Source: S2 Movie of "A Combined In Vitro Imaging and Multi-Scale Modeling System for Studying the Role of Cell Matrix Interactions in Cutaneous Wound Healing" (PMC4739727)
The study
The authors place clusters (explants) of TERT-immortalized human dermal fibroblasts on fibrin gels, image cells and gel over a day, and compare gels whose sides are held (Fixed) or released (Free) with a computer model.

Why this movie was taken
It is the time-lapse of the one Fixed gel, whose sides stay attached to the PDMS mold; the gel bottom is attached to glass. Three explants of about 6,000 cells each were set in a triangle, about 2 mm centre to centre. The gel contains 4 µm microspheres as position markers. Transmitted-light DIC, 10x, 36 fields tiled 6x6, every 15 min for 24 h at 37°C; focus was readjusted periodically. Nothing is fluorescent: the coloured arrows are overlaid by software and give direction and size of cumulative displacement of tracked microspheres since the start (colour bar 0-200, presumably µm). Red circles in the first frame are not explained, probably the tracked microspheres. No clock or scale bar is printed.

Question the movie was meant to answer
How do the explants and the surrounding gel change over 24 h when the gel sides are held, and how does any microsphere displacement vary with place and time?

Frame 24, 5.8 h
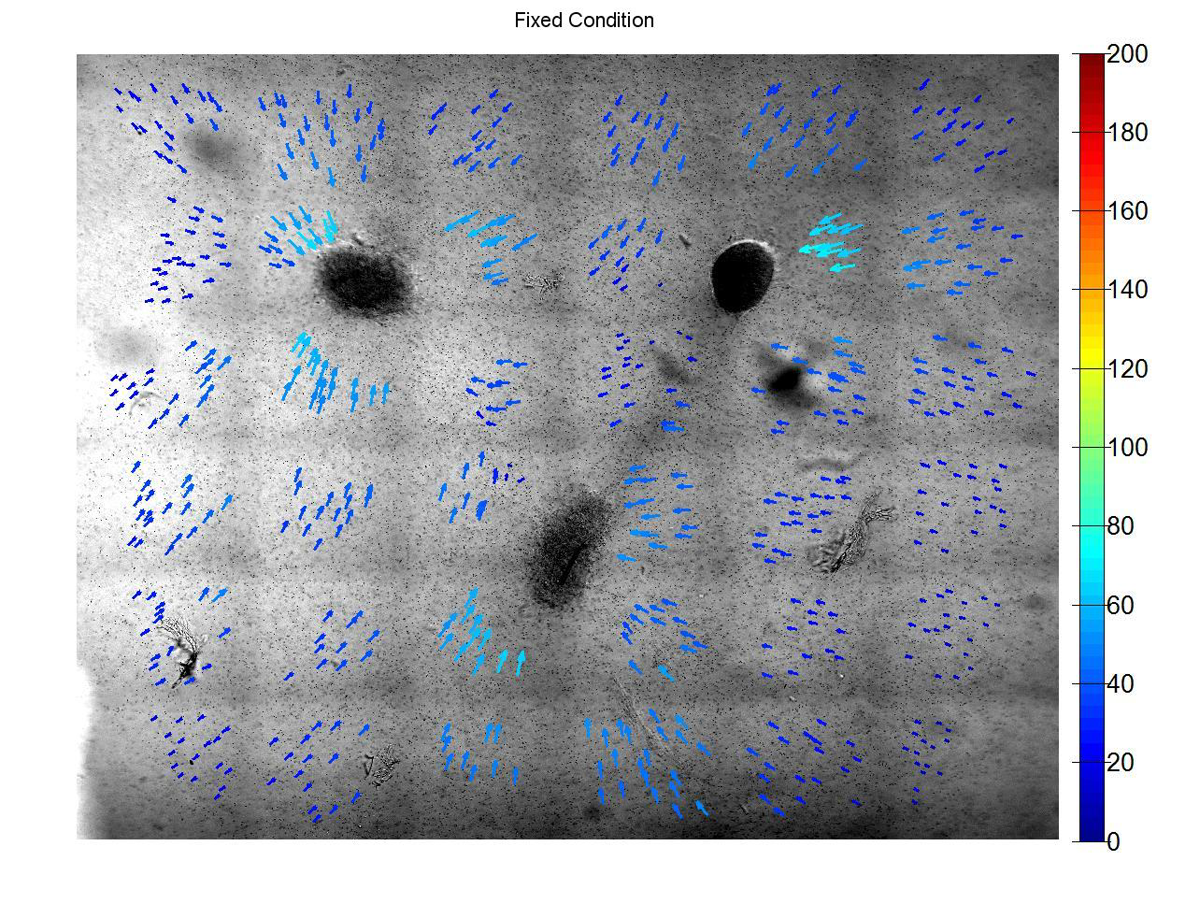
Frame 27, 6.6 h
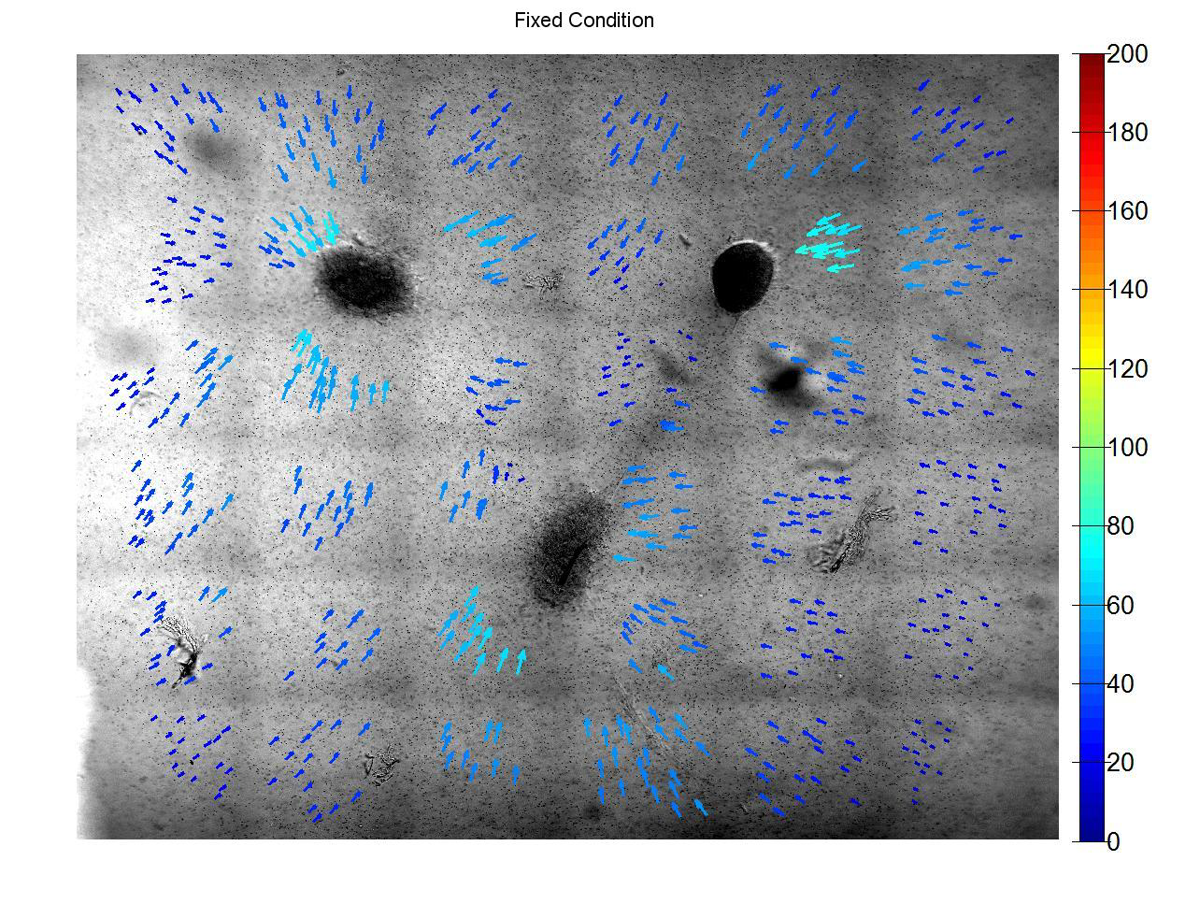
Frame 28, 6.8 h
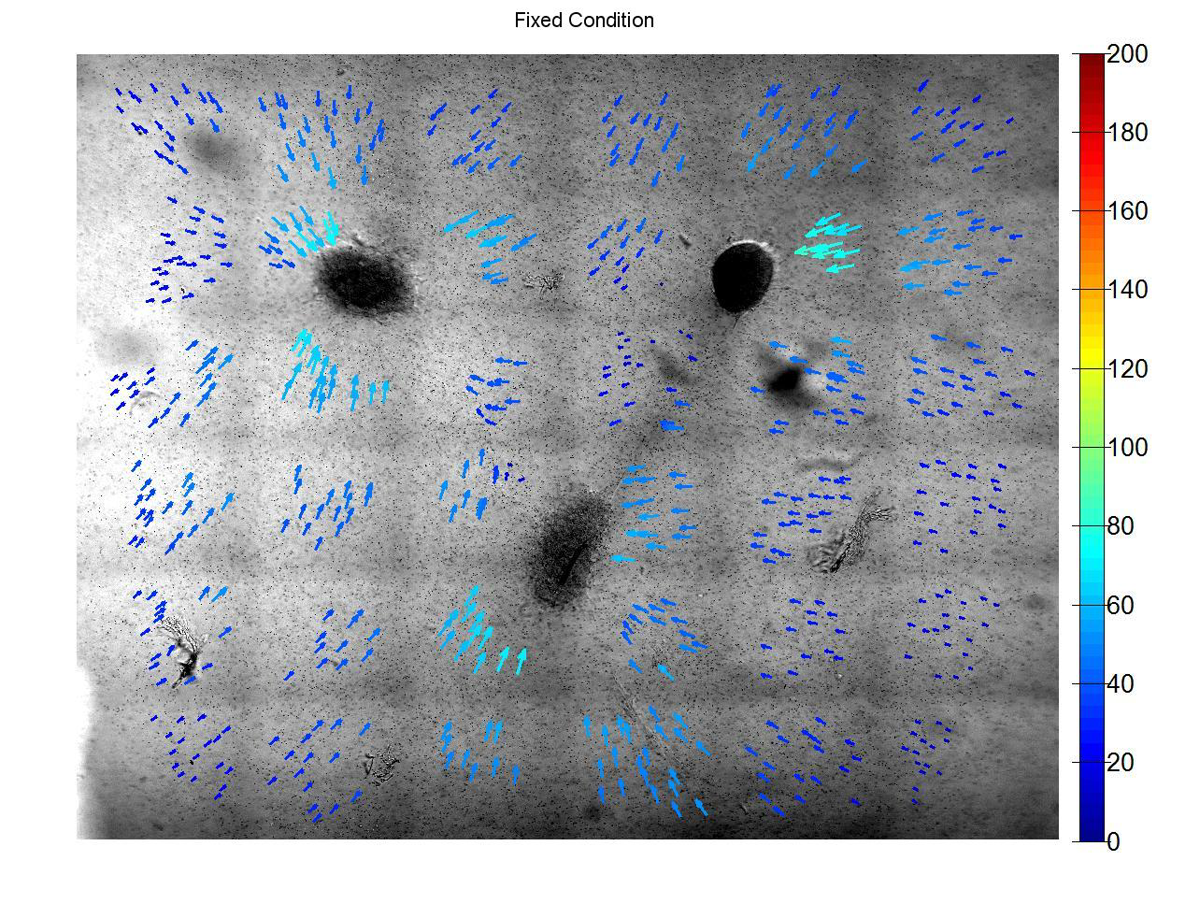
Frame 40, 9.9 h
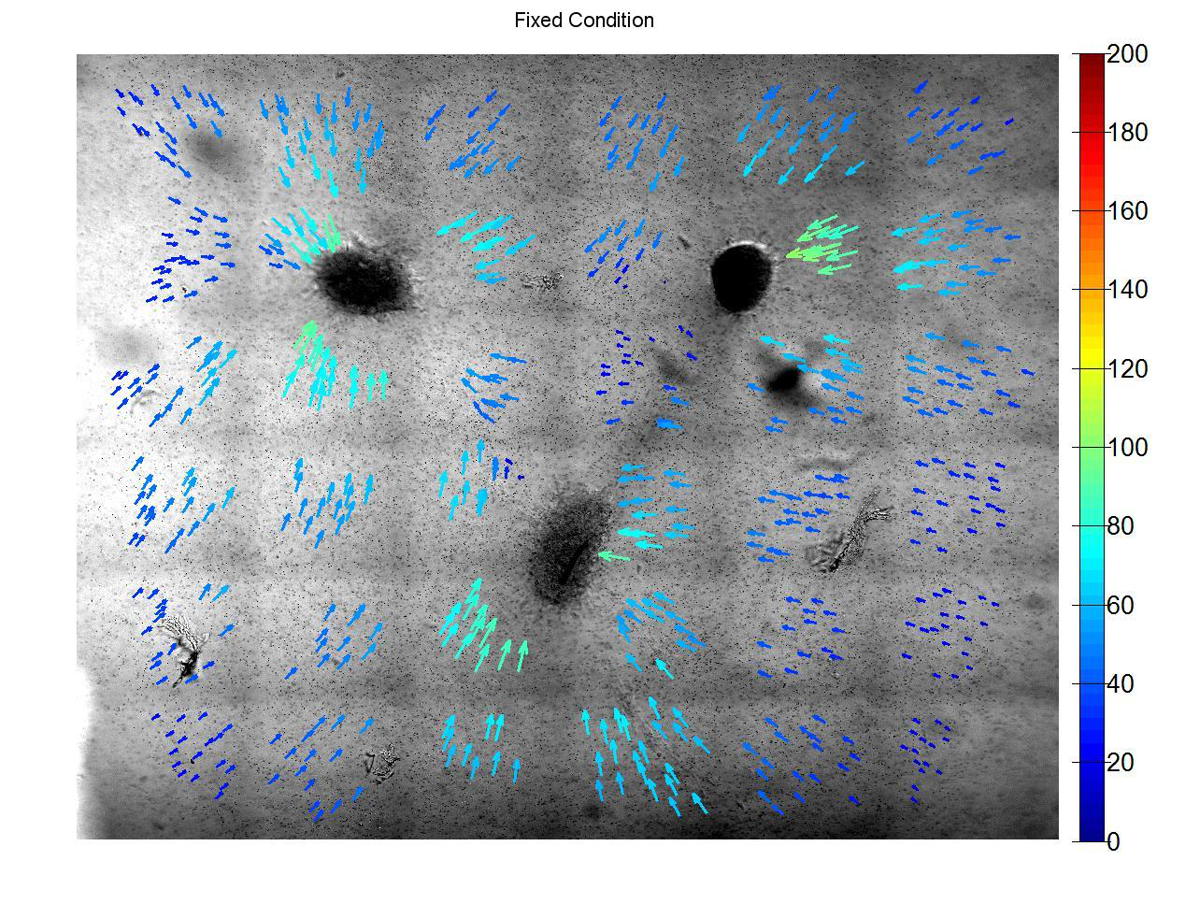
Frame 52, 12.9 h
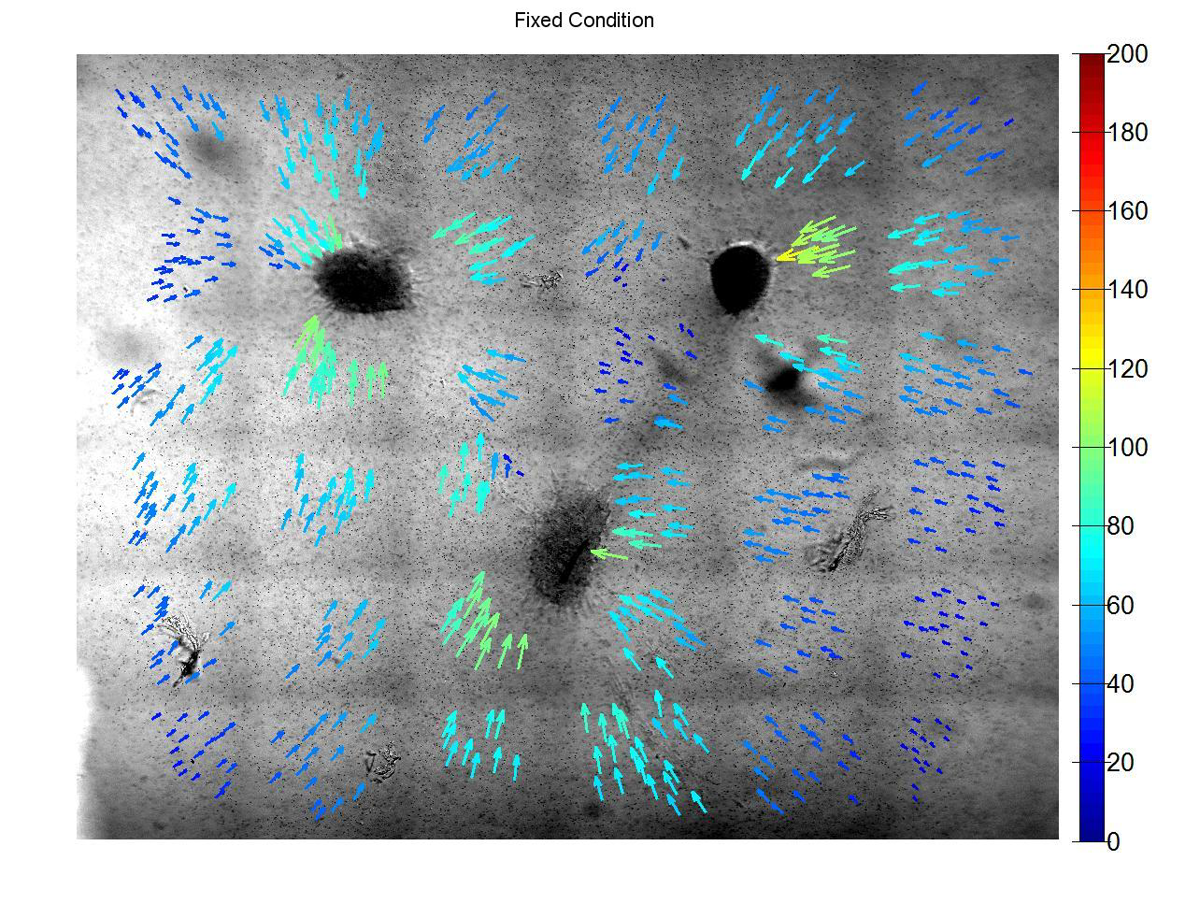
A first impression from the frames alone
The inner side of the compact cluster is a stretched zone, not just a quiet one. Seen: one bead nearest this side stays almost at zero all day, nearby beads reach roughly 20-30, and beads farther away move more, away from the cluster. Displacement that increases with distance in the direction of movement means the gel is being pulled apart there, while the outer side, where displacement rises toward the cell edge, is compressed. Inference: the cluster sits between compressed and extended fibrin and may experience very different stiffness and fibre alignment on its two faces. The earlier 'opposing pulls cancel' reading hides this sign difference.

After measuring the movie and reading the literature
Gel is stretched on both cluster faces
In one movie of one gel, the gel on the inner side of the compact cell cluster really is stretched by about 6-8% along the line to its neighbour, but the gel beyond a thin rim on the opposite side is stretched too, so the claimed contrast of one stretched and one compressed side is not supported.

Clusters of fibroblasts on fibrin pull the gel inward. The first reader saw that beads on the inner side of the compact cluster hardly move while beads farther in move more and away, and concluded that this side is stretched while the outer side is compressed.

Limits first. This is one cluster in one gel. Depth, fibre density and stiffness on its two faces were not measured, and within about 380 um of its edge the comparison is undecided.

The observation holds. The still bead is a true track (7 um at 24 h, correlation at least 0.70), and the gel beside it moves progressively faster toward the left cluster, from -8 to -115 um over about 1.5 mm. Plane fits give 6-7% extension in 3 of 3 inner boxes. A known 7% stretch reads 6.2%, and noise -0.2%.

The contrast does not hold. Outside, gel moves toward the cluster and its displacement grows toward the cluster, which is also extension. At matched distance (380-1250 um) the inner W and outer E faces read +8.1% and +6.9%, with overlapping intervals. The authors' tile averages show the same gradient.

Across the Fixed gel, extension at that distance is clear on 9 of 12 faces, positive without a usable interval on 1, and about zero on 2 (bottom N and W). In the Free gel it is clear on 5 of 6 and undecided on 1. These faces come from six clusters and some share gel.

Evidence on the other side: plane fits nearest the cluster are weaker outside than inside (3.2% vs 6.1%), and a strip against the outer edge fitted as -17%. The matched test did not reproduce that strip (+0.005 [-0.046, 0.115]). Clear rim compression appears on 4 of 12 Fixed and 2 of 6 Free faces, including the inner face of the left cluster in both gels, so it does not separate inner from outer.

Why the inner face is still is inferred. The cluster's west edge stays within 1 px, its east edge moves 16 px and its centre shifts about 46 um west, so shrinkage and translation may cancel there. That fits with stretching farther in; the two readings are not alternatives.

The paper plots these arrows, reports alignment between and around explants and says fibres stretched along tension. It gives no bead strain. Radial tension with angular compression around contracting cells is described in a network model, and long-range fibrin displacement by fibroblasts in experiment. What is left as new is a set of strain values and a corrected sign.

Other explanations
1. Near-zero bead is a failed track, debris or near the glass. Against: correlation at least 0.70 and neighbours in the same gradient. Depth not measured. Likelihood 0.05.
2. First reader's contrast, inner stretched and outer compressed. Against: outer E +0.068 at 15-105 px and +0.069 at 60-195 px, intervals above zero. For: strip fit -0.17 and lower near-box value; profile flattens or falls slightly near the edge. Rim compression with an interval below zero at 15-60 px occurs on 4 of 12 Fixed faces (compact S, left E, left S, bottom W) and 2 of 6 Free faces (left E, left W), and compact E is not among them (+0.005 [-0.046, 0.115]). Three of these six are inner faces (compact S, left E, Free left E), so compression does not mark outer faces. Likelihood 0.05 for the side, 0.15 for the rim only.
3. Quiet zone with no strain. Against: inner extension excludes zero in 3 of 3 inner boxes and at 15-105 and 60-195 px. Likelihood 0.03.
4. Drift or stitching. A uniform shift changes where displacement is zero, not strain; fits within and across tiles agree, and gel margins move in opposite directions. Likelihood 0.05.
5. Refocusing (18 um in the Fixed gel). Could bias magnitudes, unlikely to make a smooth gradient of over 100 um. Likelihood 0.05.

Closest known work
Nearest: PMC4739727 (source, opened). Same data; reports displacements, axial and radial alignment, and fibres stretched along tension. Left as new here: only the strain values by face and the sign correction.
PMC2711623 (opened, passages): fibroblasts and hMSCs on fibrin move beads hundreds of um away and align fibres perpendicular to the cell membrane. Same matrix; single cells and drug relaxation.
PMC11244807 (opened, passages): network simulation of contracting cells; fibres under tension lie roughly radially, compressed fibres roughly in the angular direction, and tethers form between cells. Same sign pattern; simulation only.
PMC4989902 (abstract only, not opened): compressive circumferential strain as airways contract in lung slices.

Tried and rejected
My first version said that compression was limited to a rim on the outer side of the compact cluster; the matched-distance test did not support that rim, and the -0.17 strip fit is not relied on because its windows can include explant edge and emigrating cells. My first count of the Free left inner face as an exception holds only near its edge. Direct matching of frame 2 to 96 lost correlation at (860,300) on the fast outer side, so matches were chained. Individual-bead tracking with 13 px windows failed for several beads. Arrow colour could not be decoded for the near-zero bead in 8 of 9 frames. The bottom row of vectors in a check lies outside the image. Overlapping windows make the bootstrap intervals too narrow. Model strain was not measured. Searches returned mainly the source paper.

